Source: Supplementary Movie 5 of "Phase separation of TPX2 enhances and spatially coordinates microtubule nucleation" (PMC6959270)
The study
The authors use purified proteins and cytosol isolated from Xenopus laevis eggs, naturally arrested in meiosis II, to ask how TPX2 acts with tubulin in microtubule nucleation, including branching nucleation, in which new microtubules start along existing ones.

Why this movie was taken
It is a concentration series of full-length TPX2. Endogenous TPX2 was removed from the cytosol with antibodies and recombinant TPX2 was added back. Seven panels, left to right: 0, 10, 25, 50, 100, 250 and 500 nM. Cy5-tubulin (red) marks microtubules; mCherry-EB1 (green) marks growing microtubule plus ends. Constitutively active Ran (RanQ69L) was added so that importins do not sequester TPX2, and vanadate to inhibit motors and prevent gliding. TIRF microscopy in coverslip flow chambers at 18 °C. The methods give 2 or 4 s per frame for such movies, without saying which applies here; no clock or scale bar is visible in the frames supplied.

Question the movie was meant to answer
Does the amount of added TPX2 affect how many microtubules form, when, and in what arrangement?

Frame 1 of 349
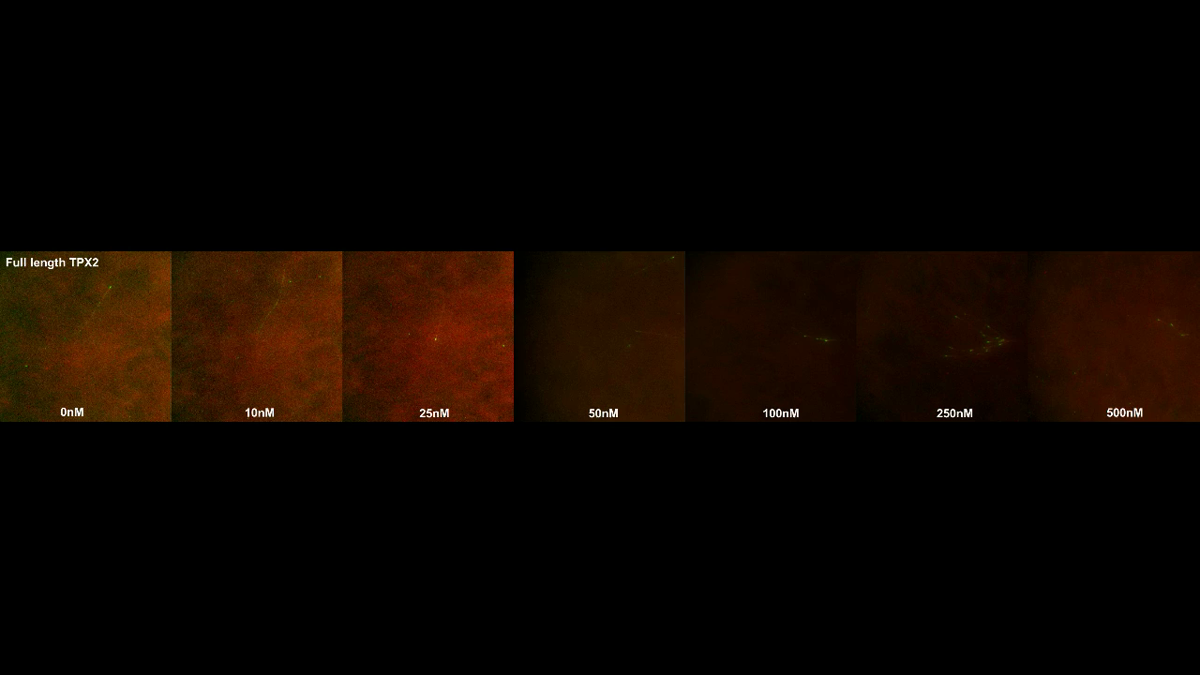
Each panel holds meiotic egg cytosol, with soluble tubulin, the γ-tubulin ring complex, augmin and EB1 but no centrosomes or chromosomes, so microtubules have to start in solution or from existing microtubules. In a spindle, Ran-GTP made near chromosomes frees TPX2 from importins. From other work, TPX2 binds microtubules and, with augmin and γ-tubulin ring complexes, starts daughter microtubules at shallow angles with the mother's polarity, so one filament can become a fan. Here RanQ69L keeps that signal on everywhere, leaving TPX2 dose as the variable. EB1 binds the growing tip's lattice, so each comet counts one growing plus end.

The doses already differ. At 0 and 10 nM a long, faint single microtubule ends in an EB1 comet, so growth without branching persists with little or no TPX2. At 25 and 50 nM only a few isolated ends appear. At 100 and 500 nM several comets line up in a short row, probably early branched clusters. At 250 nM a dozen or so plus ends spread outward from a common region, as expected for branching under way, though the branch events preceded this frame. Cytosol brightness differs between panels, probably through display scaling, so comets compare better than tubulin intensity.

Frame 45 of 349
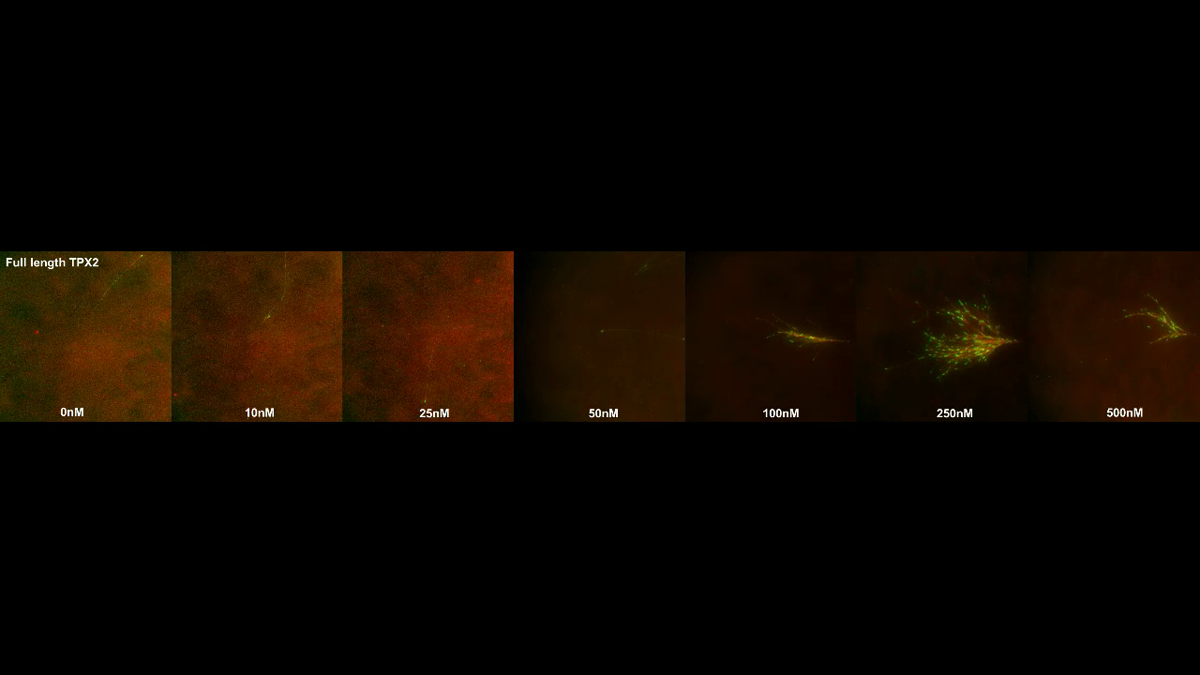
At 250 nM TPX2, branching has become self-amplifying: roughly a dozen plus ends have become about a hundred within 44 frames (about 1.5 or 3 min). EB1 comets keep appearing throughout the fan, not just at its advancing rim, so new plus ends arise within the existing array. Tubulin is densest toward the vertex, where older microtubules and their daughters overlap, and the comets spread away from it, consistent with daughters keeping the mother's polarity. Each daughter probably offers more lattice for TPX2, augmin and γ-tubulin ring complexes, which would explain why the gain accelerates.

The rows at 100 and 500 nM have grown into small fans, supporting the earlier reading of branched clusters. The 500 nM fan remains much sparser than that at 250 nM, though a later start could explain one field.

At 50 nM the filament in the field corner already branches: new plus ends appear near its rear end at about frames 3 and 30 and run outward at a shallow angle to it, so a small fan starts with its tips leaving the field. At 10 nM a second plus end has just lit up on the rear stretch of the older lattice, its origin not yet clear. At 0 and 25 nM, single microtubules only elongate.

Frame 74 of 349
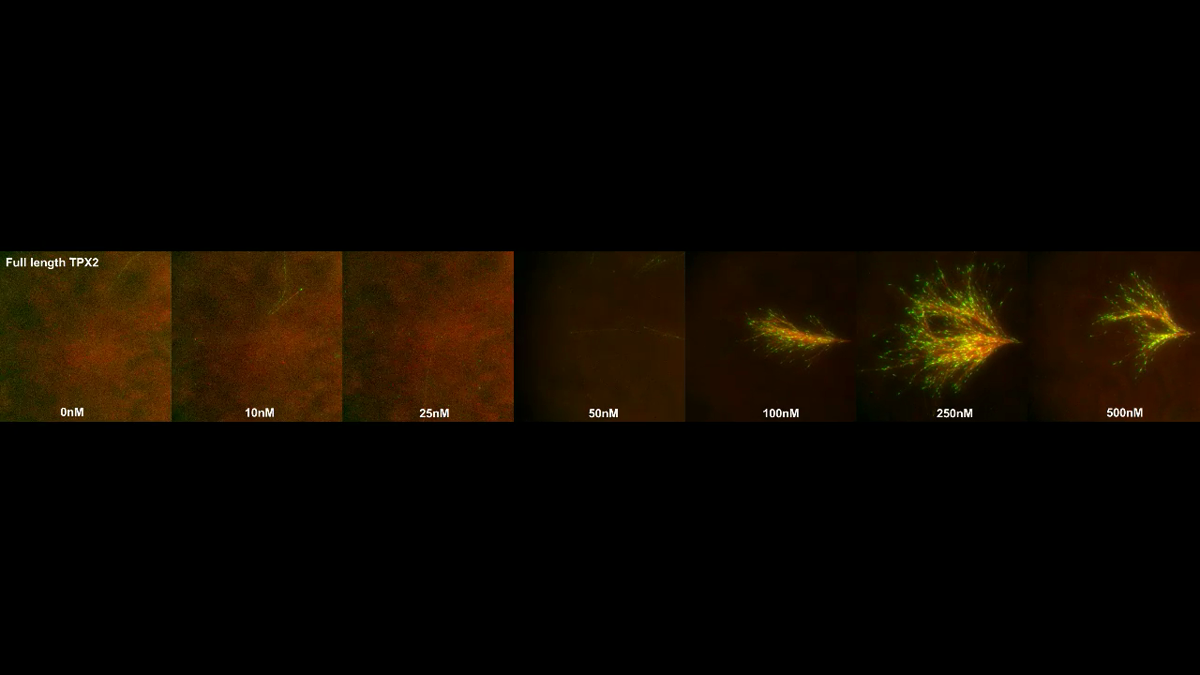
Branching has now taken hold at 100, 250 and 500 nM, and the arrays mostly enlarge by using their own microtubules as templates. At 250 nM, comets keep filling the fan while tubulin thickens along its arms, yet a pocket between them stays almost empty. Nucleation favoured on existing lattice would leave such a gap, but so would a local obstruction at the surface.

The 500 nM fan has gained many plus ends along two diverging arms: its comets have more than tripled since frame 45, as fast a relative gain as at 250 nM or faster, which favours a delayed start over a weak response. The 100 nM fan also thickens but stays narrower. All three vertices hold position as plus ends advance, consistent with growth rather than gliding under vanadate.

At 10 nM, the plus end that appeared on the older filament's rear lattice peels away from it. The two share a rear end and start only about 10° apart with the same polarity, so this is probably a shallow-angle daughter; the angle looks steep only where the mother bends away. At 50 nM, the corner fan adds further plus ends that run out of the field, and a second comet now trails the long central filament. At 0 and 25 nM, no array forms.

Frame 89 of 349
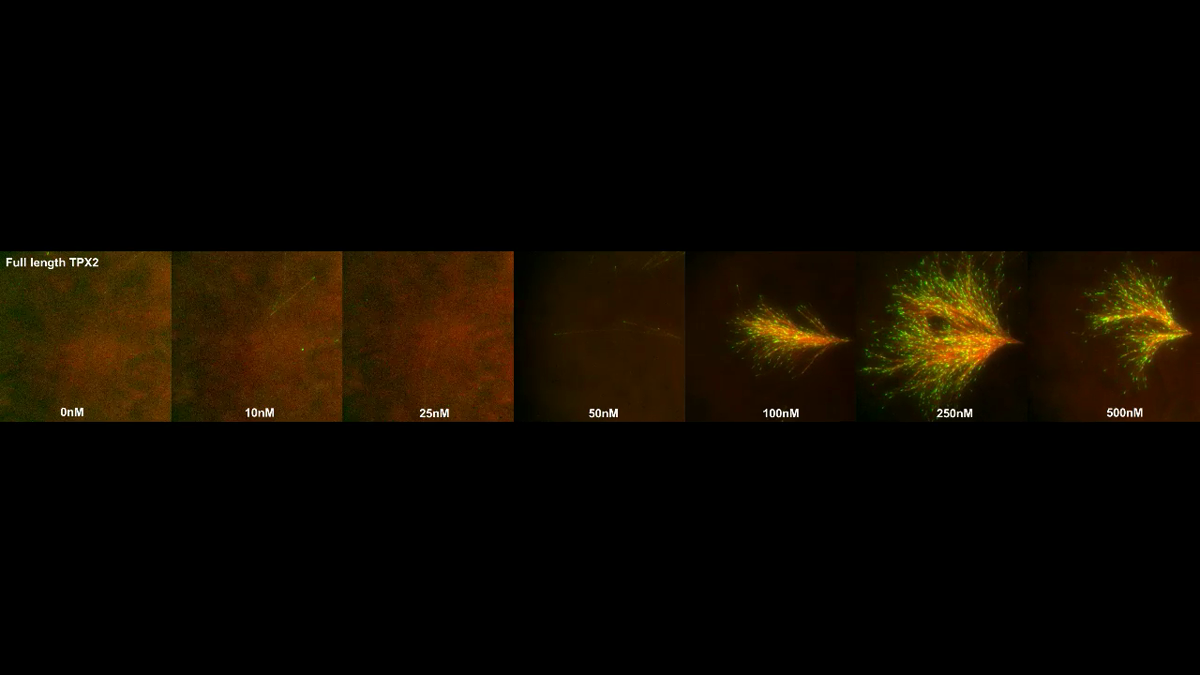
Branching keeps compounding in all three high-dose fans. In 15 frames (30 or 60 s), EB1 comets rise by half or more at 250 and 500 nM and nearly double at 100 nM. At 250 nM, plus ends and tubulin have filled much of the dark gap between the fan's arms, and the pocket there has shrunk from its borders inward. No separate cluster appears inside it, so the pocket seems to close by growth and branching from the surrounding lattice rather than by nucleation in solution. The fan's tips now reach the field edge, so plus ends beyond it go uncounted.

At 100 nM the fan widens and thickens along its axis, and at 500 nM comets are populating the space between the two arms. Both still trail 250 nM in number, but not in relative gain.

At 50 nM the corner fan keeps sending new plus ends outward from its vertex. Near mid-field, one comet steadily extends the long filament while a second follows behind it in nearly the same direction, slightly off its line and at similar speed; its origin lies near or beyond the field edge. At 10 nM the probable daughter keeps elongating, and 0 and 25 nM still build no array.

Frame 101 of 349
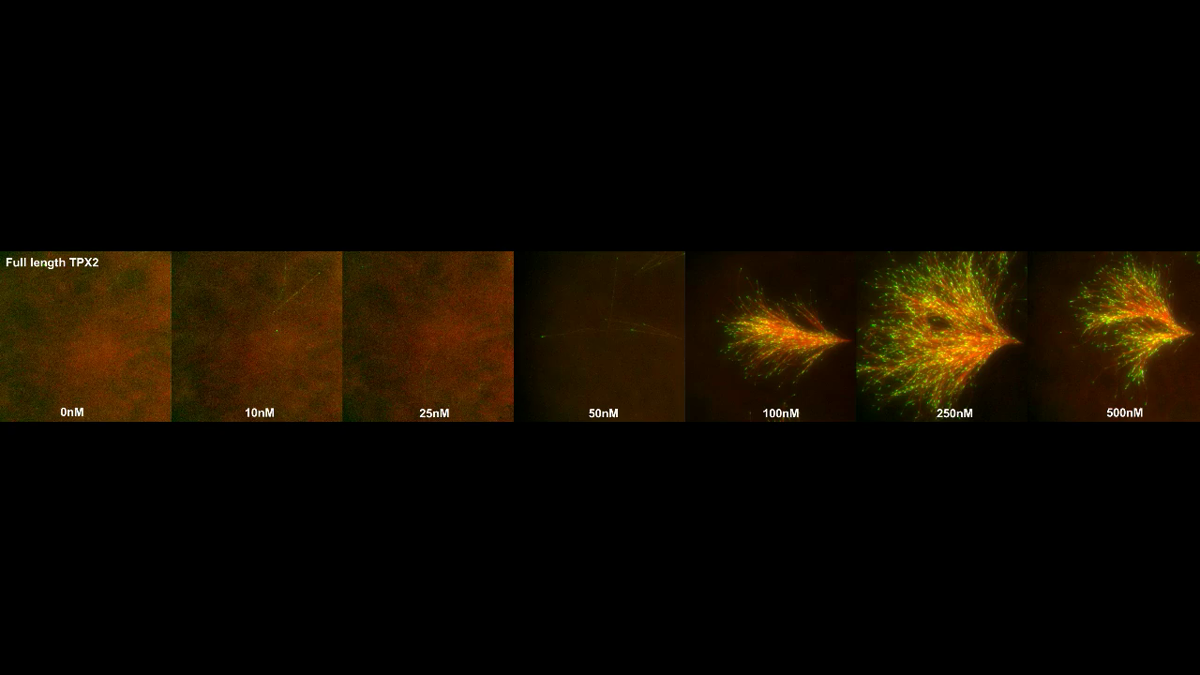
Branching keeps widening the three high-dose fans. At 250 nM, plus ends push into the remaining margin upstream of the tips and beyond the field edge. At 100 nM the fan broadens modestly, and at 500 nM the arms fill in with more comets though a gap remains between them.

The 250 nM pocket hardly changes despite dense, branching lattice all round it. Something local, such as a surface defect or microtubules lying above the TIRF layer, may be keeping it dark, so it says little about nucleation in solution.

At 50 nM, the leading two plus ends advance steadily and further comets follow along nearly the same line and direction. This fits sparse, same-polarity branching like that in the corner fan, where several filaments now diverge from one vertex inside the field. A long, steeply angled filament also appears there within about two frames, too abruptly for its comet's speed, so it probably drifted into the TIRF layer rather than branching off. From 0 to 25 nM, still no array forms.

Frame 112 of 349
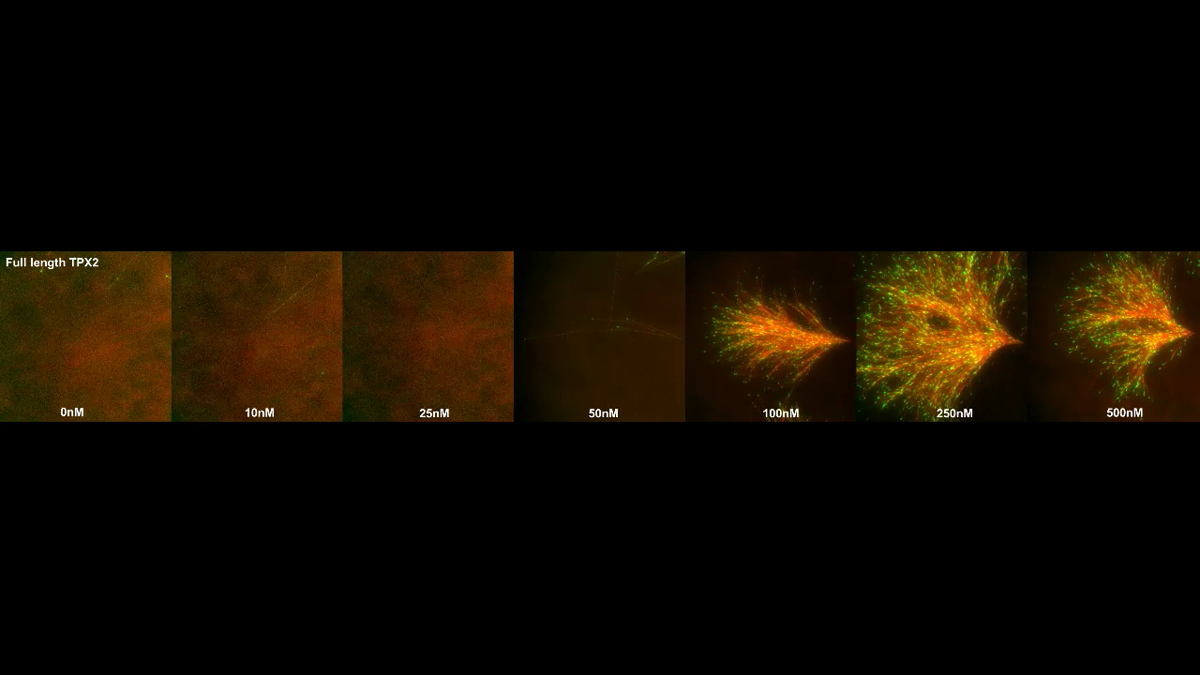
Existing fans keep getting denser while their edges creep outward, as expected if branching adds plus ends and elongation sets the pace of the rim. At 500 nM, comets fill the outer space between the two arms, leaving a narrow cleft nearer the vertex. At 100 nM, the tubulin-rich core extends behind a rim of EB1 comets, probably because daughters add overlapping lattice there. Neither rim advances faster than the lone leading plus end at 50 nM, which grows steadily to the field edge. TPX2 dose therefore seems to act on how many plus ends form rather than how fast they grow.

At 250 nM comet numbers are nearing a plateau, with the field full and comets crowded, and the pocket shrinks only slightly within the dense array, which favours a local obstruction.

At 50 nM, the corner group is a sparse fan whose vertex lies in the field: its comets run outward, away from the vertex, and leave through the corner, so most of its growth is out of view. Along the central line, several more plus ends follow the leader. At 0 nM, one or two faint plus ends appear near the edge; 10 and 25 nM still show no array.

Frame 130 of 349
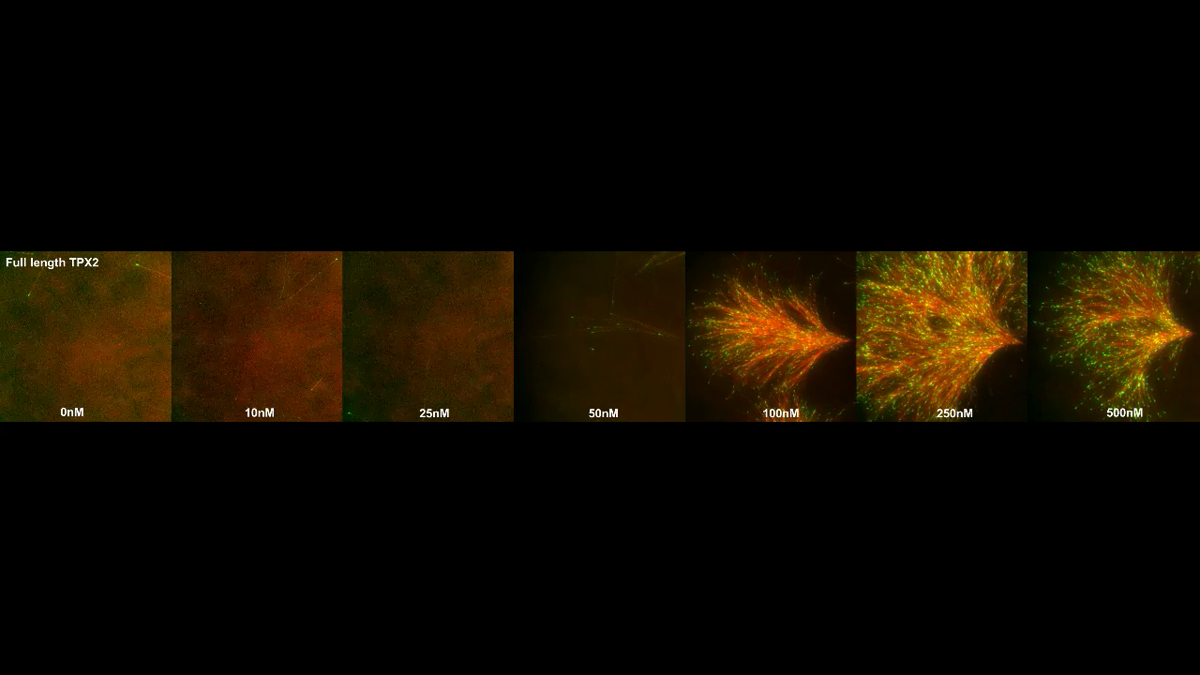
Branching at 100 nM is still recruiting plus ends: the fan lengthens and widens, and EB1 comets persist along its tubulin-rich arms as well as at the rim. A separate group of comets thickens at a neighbouring field edge, so the dose probably supports more than one nucleation site, although that group's origin is out of view. At 500 nM the cleft between the arms largely fills and one arm spreads toward the edge. At 250 nM the pocket narrows further, so whatever keeps it dark is not a complete barrier.

At 50 nM several plus ends advance with slightly diverging headings from a common line, which strengthens the case for sparse, same-polarity branching. A new plus end also appears on the rear stretch of the steeply angled filament, and the corner fan keeps sending comets outward. Below the common line a separate plus end starts away from any visible lattice, probably an independent microtubule.

With no added TPX2, two plus ends grow steadily, both trailing tubulin lattice, and neither gains daughters. At 10 nM the probable daughter's tip reaches the field edge, leaving two diverging filaments but no fan, and only brief comets show at 25 nM. Elongation therefore continues without added TPX2, while fan formation depends on dose.

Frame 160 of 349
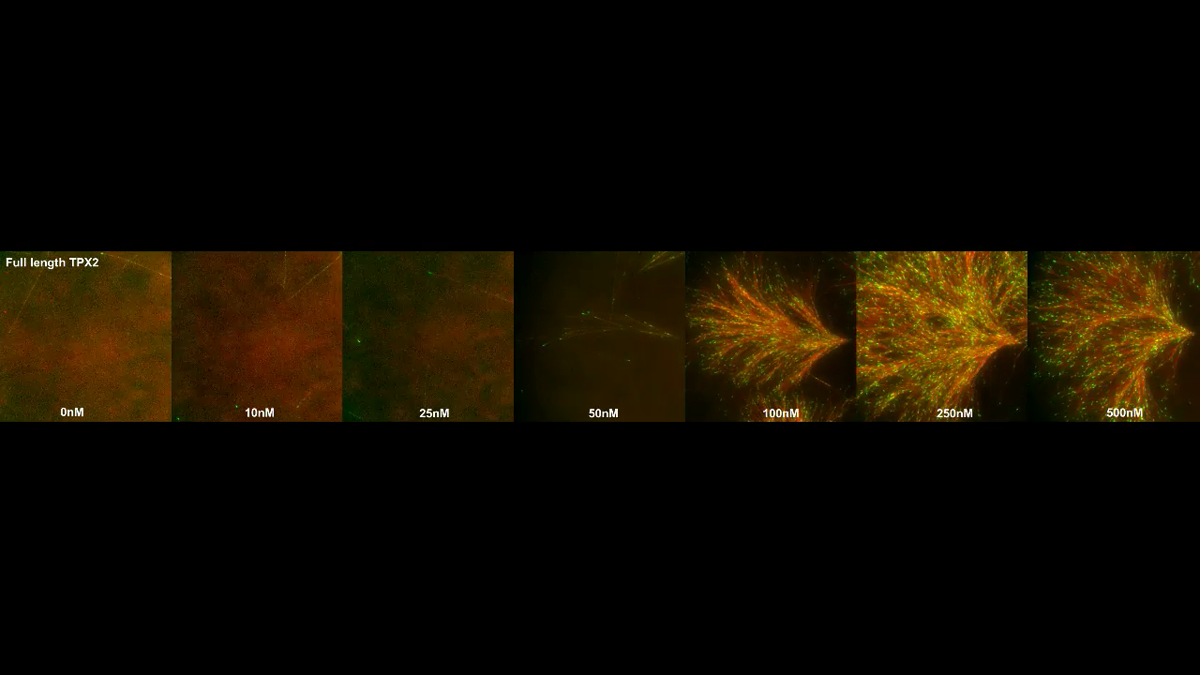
At 100 nM, older lattice and new growth are diverging: tubulin signal in the fan's core fades and the arms resolve into separate streams, yet EB1 comets stay as plentiful as before, including near the vertex, where the oldest microtubules should lie. Plus ends are therefore probably still being made deep inside the array. The fading may reflect shrinkage of older microtubules, bleaching of lattice-bound Cy5-tubulin, or bundles lifting out of the TIRF layer, so it is not proof of disassembly.

At 250 and 500 nM, comet numbers have levelled off in crowded fields, and field edges limit any comparison of their totals.

At 50 nM, branching can now be followed directly: the plus end that began on the steeply angled filament runs up along it, peels away at a shallow angle with the same polarity, and others start behind it. The common line becomes a narrow sheaf of several gently diverging filaments, so branching there looks likely too, but sparse. One microtubule below the sheaf grows the opposite way.

At 0 and 25 nM, lone comets advance steadily at similar speeds, leaving faint unbranched lattice, and 10 nM forms no fan. The rear ends of the older filaments at 10 and 25 nM have crept toward their plus ends, so lattice is probably also being lost from the minus end.

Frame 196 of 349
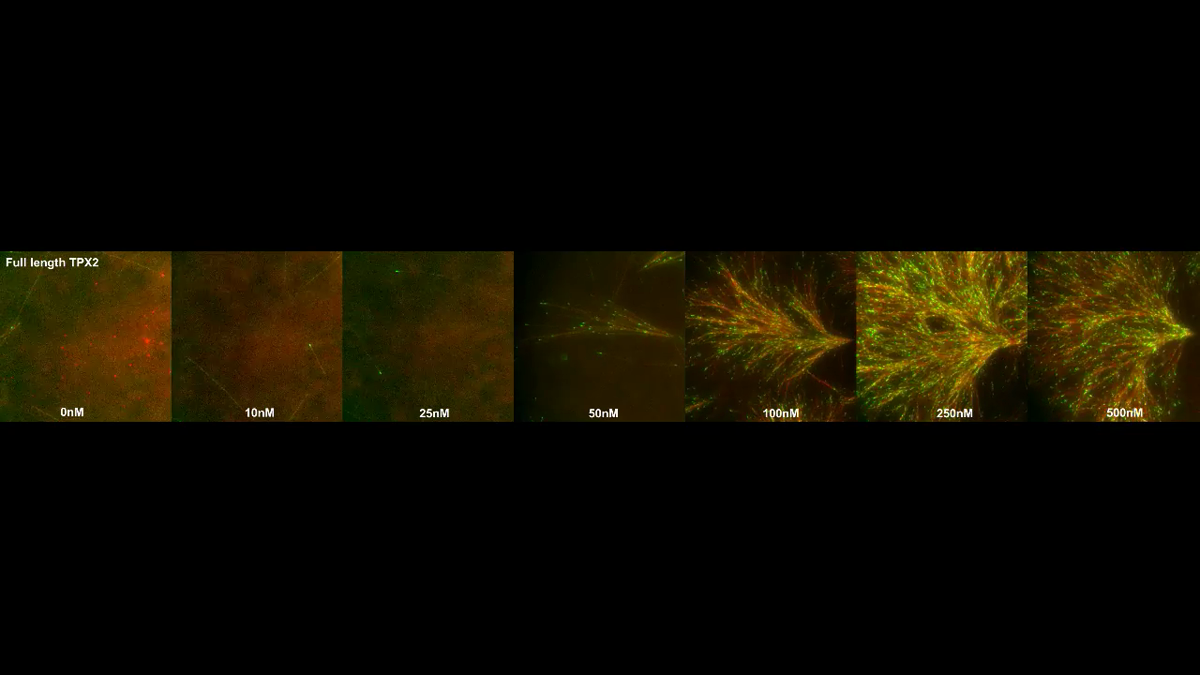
Branching at 50 nM is amplifying, slowly and sparsely. The narrow sheaf has become a small fan: EB1 comets in the field roughly double in 36 frames (72 or 144 s), and many appear behind the leading tips, nearer the convergence point, almost all heading outward. New plus ends arising from older lattice with shared polarity fit branching better than chance alignment, and the shallow daughters seen earlier on the steep filament and in the corner fan support that reading. Doubling here takes about twice as many frames as it did in the higher-dose fans, so 50 nM branches at a lower rate as well as filling the field later.

At 100 nM, tubulin signal keeps fading and the streams separate, yet comets persist to the vertex, so growth continues while the net array thins or bleaches. At 250 and 500 nM, the fans stay rich in comets and change little in extent, though the 250 nM pocket, nearly closed before, darkens and opens again.

At 0 nM, tubulin-bright specks and a diffuse haze drift across without EB1 or filaments, so they are probably passing aggregates. Separately, two plus ends enter one after the other from a field edge and grow along the same path across the older filament, their origin out of view. Lone plus ends grow at 10 and 25 nM.

